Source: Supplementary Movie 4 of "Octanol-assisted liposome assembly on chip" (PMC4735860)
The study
The authors develop a microfluidic chip method for making cell-sized liposomes. No living cells are involved. At a six-way junction, an inner aqueous stream, two side streams of 1-octanol carrying lipids, and two outer aqueous streams meet and run into a wider downstream channel.

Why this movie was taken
It follows the inner aqueous solution at the junction during production. The inner solution contains the water-soluble dye Alexa Fluor 350 (0.5 mM) and the surfactant poloxamer 188; the dye was put only in this solution, so bright signal reports where it is. The octanol carries 2 mg/mL lipid (99.9% DOPC, 0.1% of the rhodamine-labelled lipid Liss Rhod PE); the outer solution contains poloxamer 188, 15% ethanol and 15% glycerol. Single greyscale fluorescence panel; that it shows only the Alexa Fluor 350 signal is inferred from the caption and text. The printed clock runs from 0.0 to 960.4 ms over 200 frames, about 4.8 ms apart. Scale bar 20 µm.

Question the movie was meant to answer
What happens to the dyed inner solution at the junction, and where does the dye go?

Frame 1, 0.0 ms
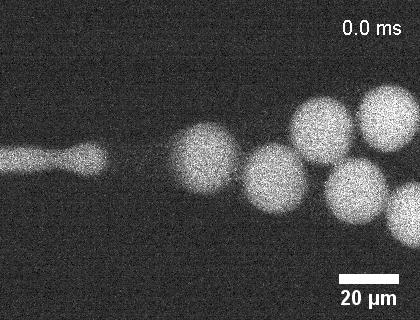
This is a cell-free system that builds cell-sized compartments from three liquids. A dyed aqueous stream, destined to become the liposome lumen, enters the junction flanked by octanol carrying DOPC, and outer aqueous streams squeeze both from the sides. In this method, shear from the outer flow pinches the stream into water-in-octanol-in-water double emulsion droplets. Lipids line both octanol-water interfaces, and as the octanol later gathers into a pocket and separates, the two monolayers meet to form a bilayer. Poloxamer 188 is there to stabilise the interfaces. Alexa Fluor 350 reports only the inner solution, so the movie tests whether that solution is cut into uniform parcels and whether the dye stays inside them; octanol and lipid are unseen.

Production is already running. The inner stream ends in a rounded bulb behind a slight neck, either the start of the next droplet or the tip relaxing after the last pinch-off; one frame cannot say which. Downstream, released droplets of similar size, about 20 µm across, stagger into two rows. Dye fills each one, while the gaps stay near background, so there is no obvious leakage. The droplets' lower brightness near the junction may reflect motion or illumination rather than less dye.

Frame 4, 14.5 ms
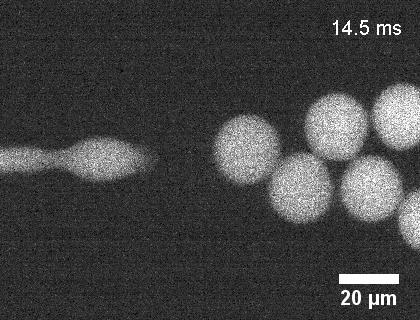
The inner stream is filling its next droplet, so the first frame's bulb was the start of a new parcel, whether or not it began as a recoiling tip. Over about 10 ms it swells from roughly 11 to 15 µm across while its front creeps forward about 3 µm per frame. In the last 5 ms the front jumps about 8 µm and the bulb stretches into a spindle. Probably the enlarged bulb now blocks more of the junction, so the faster outer streams drag it downstream harder than interfacial tension can hold it back. Its faint, tapered tip is partly motion blur. The neck still carries dye, so no pinch-off has happened.

The released droplets slow and crowd as they enter the wider channel: the newest moves about 14 µm, its neighbour about 9 µm, and those further on only about 5 µm. As the newest catches its neighbour, the two shift to opposite sides, building the staggered rows. Their dye stays separate, with no fusion. The newest droplet's edge sharpens as it slows, supporting motion as one cause of its earlier dimness.

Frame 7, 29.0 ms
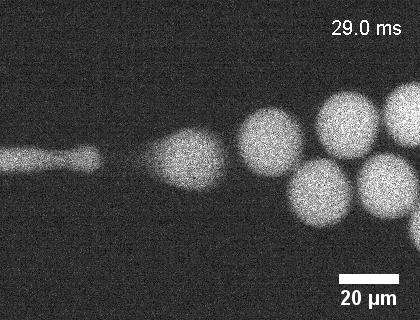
The junction completes a pinch-off here, cutting the dyed stream into a new droplet between 24.1 and 29.0 ms. The spindle first stretches and thins to about 11 µm, then its front flares to about 17 µm while a thread still feeds it. The front probably widens because flow slows in the wider channel, so fluid from the thread piles up behind it. Outer-flow shear and interfacial tension then presumably sever the thread.

Tension appears to round both cut ends: the droplet is about 21 µm across with a faint tail, and the upstream stub ends in a 9 µm knob. That knob resembles a smaller version of the first frame's bulb, so the rounded tip left by one cut probably seeds the next droplet. One cycle may take roughly 30 ms.

No satellite droplet is evident, and the gap carries little dye. The newborn's dimness and soft edge fit fast motion. The previous newest droplet moves only about 8 µm and drifts off-axis, away from its neighbour.

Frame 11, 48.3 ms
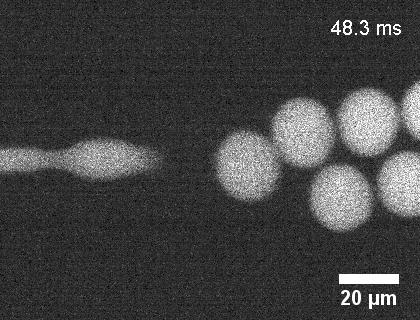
The junction is loading its second observed droplet by the same slow-then-fast sequence as the first, so parcel formation looks periodic. The relaxed knob swells from 9 to about 16 µm over roughly 14 ms while its front advances only about 3 µm per frame; in the last 5 ms the front jumps about 10 µm and the bulb draws out into a 14 µm-wide spindle. That repeat fits the blocking-then-drag explanation. The neck still carries dye, so this droplet is not yet cut. Matching the two spindle stages gives a cycle of about 34 ms, slightly longer than my estimate of 30.

The newborn droplet loses its tail within one frame, as tension should make it do, then slows from about 6 to 2.5 µm per frame. On reaching its neighbour the pair shift to opposite sides, extending the staggered rows. Both are about 21 by 23 µm, and a thin dim seam still separates their dye. The newborn brightens as it slows, though illumination could contribute.

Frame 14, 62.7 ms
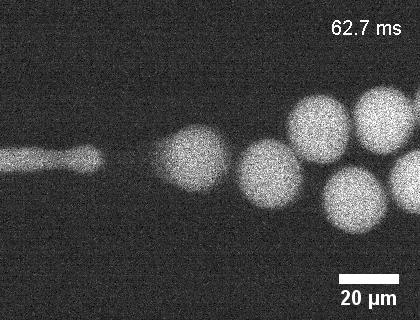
The junction cuts off its second observed droplet, between 57.9 and 62.7 ms, one full cycle (about 34 ms, to within a frame) after the first. That implies roughly 30 droplets per second. The newborn is again about 22 µm across with a brief tail, so this short run suggests steady parcel size as well as timing.

The front slows only modestly, from about 10 to 7 µm per frame, while widening to about 18 µm. That fits my view that fluid piles up where flow slows; crowding by the droplets ahead could add resistance. Just before the cut, the thread has two narrow points with a small swelling between them. The stream appears to break at the downstream one, and tension probably gathers the swelling into the stub's 9 µm knob. If so, fluid that might have become a satellite droplet instead seeds the next parcel.

No satellite or obvious dye leak appears. The previous newborn keeps drifting off-axis, its dye still separate from its neighbour's.

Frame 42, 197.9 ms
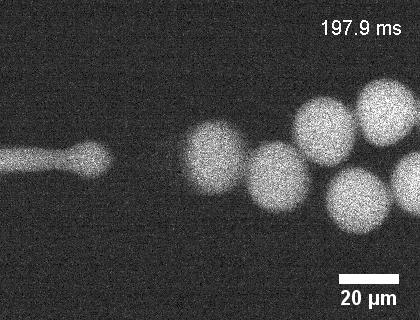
The junction is running as a steady droplet generator: it repeats load, stretch and cut with no visible drift in parcel size or in where the dye goes. The cuts near 159 ms and 193 ms, compared with the one at 62.7 ms, fit three and then one more cycles. That refines the period to about 33 ms, still roughly 30 droplets per second.

Each newborn now clearly flattens along the flow just after its tail retracts, about 20 by 25 µm here, then relaxes toward 21 by 23 µm. Recoil plus abrupt slowing probably causes this. Successive droplets go to opposite sides because each is probably deflected into the gap left by the one ahead, making the staggered rows self-perpetuating.

Brightness keeps rising downstream even after droplets slow to similar speeds, so motion alone does not explain it. The dyed outline narrows by roughly 5% over the same stretch, which would fit droplets becoming taller, or losing some water and concentrating their dye; uneven illumination may add to it. No fusion, satellite or obvious leak appears in the sampled moments.

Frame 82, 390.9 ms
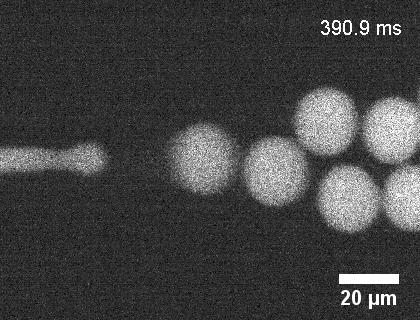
The junction is holding the same production rhythm while the packing of droplets downstream keeps shifting. Six more parcels are cut over this interval, so the period stays near 33 ms. The newest droplet is about 22-23 µm across and almost round, caught slightly earlier after pinch-off than its flattened counterpart at 197.9 ms, and the upstream stub again ends in a small knob. Steady timing and parcel size suggest that the liquid flows at the junction are well balanced.

The rows still fill alternately from opposite sides, but one row kinks: near 256 ms a droplet has been pushed beyond 20 µm off-axis, and the next in its row leaves less than 10 µm off-axis. By 390.9 ms both rows happen to run nearly parallel. Droplets slow from about 2-3 µm per frame on joining a row to 1-2 µm further along, so each probably meets a slightly different gap between its neighbours. None of this visibly disturbs the cutting.

Close neighbours keep separate dye, and the gaps stay dark. Their interfaces, probably helped by poloxamer 188 and lipid, evidently resist fusion under crowding. The dye confirms lumen retention, but cannot show whether bilayers have formed.

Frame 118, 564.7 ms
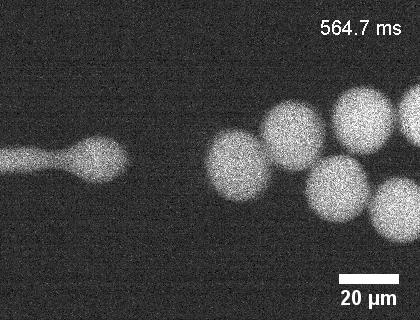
The junction keeps metering out dyed parcels at the same pace while the packing downstream changes again. Five more droplets are cut over this interval, the last two in sequential cycles, and matching equal stages gives a period of about 33 ms. The inner stream is now loading the next parcel, a bulb about 15 µm wide behind a thin neck, much like the bulb seen near 502 ms.

The rows, nearly parallel at 390.9 ms, now fan outward again. In between, the row that had stayed more even kinks in its turn: one droplet leaves more than 20 µm off-axis near 483 ms and the next in that row less than 10 µm off-axis near 531 ms. Small differences in how each newborn meets its neighbours probably shift the packing. Newborns still advance about 4 µm per frame against 2-3 µm for those ahead, so they catch up, touch and are deflected to alternate sides.

Even touching droplets stay distinct, with no visible fusion, satellites or dye in the gaps. Crowding therefore rearranges the droplets without detectably affecting encapsulation or the rhythm of cutting upstream.

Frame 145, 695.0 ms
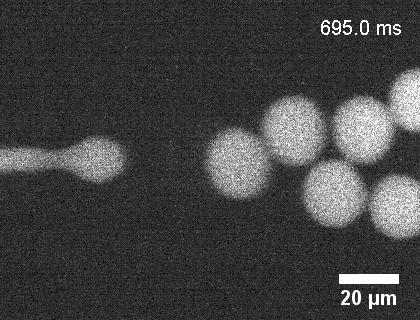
The junction is still cutting at an unchanged pace: four more parcels leave the inner stream over this interval. The new bulb is about 15 µm wide and at nearly the same loading stage as at 564.7 ms, its front only about 1 µm less advanced, which keeps the period near 33 ms. The last two cuts, near 647 and 681 ms, fit that rhythm. The newest droplet again measures about 21 by 24 µm.

Droplets still go to alternate sides, but each row's path varies. One stays near the axis, roughly 10 µm off it, while the droplet ahead in its row drifts outward, so the row is kinked rather than evenly fanned. Contact with neighbours on both sides probably holds it there. It slows from about 2 to 1.5 µm per frame without merging.

The gaps stay dark, with no obvious satellites or leak. Cutting thus appears to be set by flow and interfacial tension at the junction, largely independent of downstream packing.

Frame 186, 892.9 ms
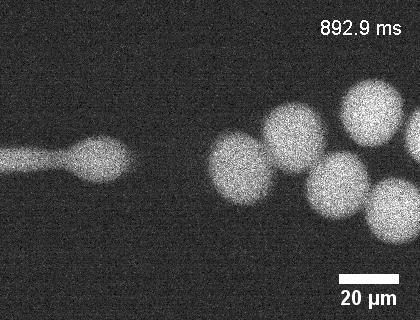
The junction continues as a steady generator, releasing six more parcels over this interval. The forming bulb is again about 15 µm wide but roughly 2 µm further advanced than at 695.0 ms, keeping the period near 33 ms. The last two cuts, near 842 and 875 ms, are about one period apart, and the newest droplet measures about 21 by 25 µm, so parcel size also holds.

Packing downstream changes again. Near 830 ms it still resembles 695.0 ms, but over the next 60 ms or so one droplet drifts from about 10 to 15 µm off-axis, while the droplet ahead in its row stays closer to the axis. The row opens a gap of several micrometres, whereas neighbours in the opposite row remain in contact. A following droplet probably wedges in from the axis side and pushes it outward.

Dye remains confined even in touching droplets, with no visible fusion, satellites or leak. That again separates cutting from downstream crowding.

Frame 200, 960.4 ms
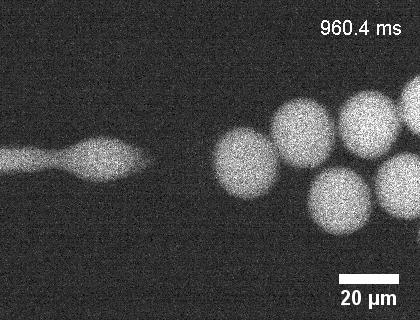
The junction completes two more load-stretch-cut cycles, bringing the run to about 29 parcels in 960 ms, or roughly 30 per second. The newest droplet is again about 21 by 24 µm. The forming bulb is still about 15 µm wide, but its tapered front has advanced roughly 4-5 µm further than at 892.9 ms, placing it early in the fast stretch. Allowing for that lead, the period stays near 33 ms.

Downstream, contacts prove temporary. The newest droplet at 892.9 ms is deflected to one side and touches a neighbour in the opposite row, then separates from it across a dark gap while drifting about 14 µm off-axis. The droplet ahead in its row stays near 9 µm, so the row kinks again, probably because later droplets push in from the axis side.

Parting intact after apparent contact is stronger evidence against fusion than separate dye alone. With no obvious satellites or leak, the movie's answer is consistent: the inner solution becomes regular, dye-retaining parcels. Octanol separation and bilayer formation remain untested here.

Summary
This cell-free system cuts a dyed aqueous stream into cell-sized parcels intended to become liposome lumens. The inner solution slowly loads a bulb at the junction. Once the bulb is about 15 µm wide, outer flow probably drags it into a spindle, its front flares, and the feeding thread breaks (24.1-29.0 ms, again 57.9-62.7 ms). Interfacial tension presumably rounds both ends, and the stub's 9 µm knob seeds the next parcel. The cycle takes about 33 ms throughout, with 29 cuts by 960.4 ms, each six or seven frames after the last; the newest droplet is about 21 by 24 µm. Droplets slow in the wider channel, catch up and are deflected into two rows, strictly alternating sides in every droplet followed. The kymograph, taken across one row near the channel exit, supports this: about 15 droplets cross it, roughly half of those cut. Row packing changed repeatedly (nearly parallel at 390.9 ms, fanned at 564.7 ms, kinked at 695.0 ms) without altering the cutting rhythm.

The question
The dyed inner solution is repeatedly pinched into separate, similar droplets, and the dye leaves inside them. The movie answers this clearly at the junction: loading and stretching appear at 14.5 and 48.3 ms, pinch-off at 24.1-29.0 and 57.9-62.7 ms, and the same rhythm persists to 960.4 ms. Shortly after each cut the gap behind the newborn returns to within a few per cent of droplet signal, with no satellite of about 2 µm or more as bright as half a droplet. Neighbours that touch later part intact across dark gaps, as between 892.9 and 960.4 ms. Retention is answered only partly, because each droplet stays in view for less than about 0.2 s and faint leakage would be missed. Octanol and lipid are unseen, so octanol separation and bilayer formation are untested.

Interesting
1. Packing instability. In the kymograph, the sampled row is even at first, then alternates between outward and inward droplets around frames 43-95 and again around 137-190. The opposite row has an outward-inward episode of its own, strongest around frames 100-140. Exit distances range from about 6 to 25 µm off-axis. Crowding may buckle the rows collectively, but so few episodes cannot establish periodicity. Longer recordings at varied outer flow or channel width would test this.

2. Contact without fusion. Crowded droplets touch in projection, stay distinct and then part. In the paper's lipid-channel recording of the same kind of production, a separate run, octanol and lipid surround each core and gather into a cap on its leading side, so the touching dye cores here are probably still separated by such layers. I am confident about the lack of fusion, not about which component prevents it. Omitting lipid or poloxamer 188 in turn, while imaging dye and lipid together, would show which matters.

3. Downstream brightening. Droplets brighten by nearly 20% after their first slowing, while their dyed outline narrows by about 5% in diameter. Uneven illumination alone fits poorly, because the brightness slope within a droplet does not follow the rise between droplets, and early on runs the opposite way. Droplets becoming taller as they narrow, or water loss to the outer solution with its glycerol and ethanol, could each contribute; focus or depth changes also remain possible. Measuring droplet height, correcting with a uniform dye solution, and matching outer osmolarity would separate these.

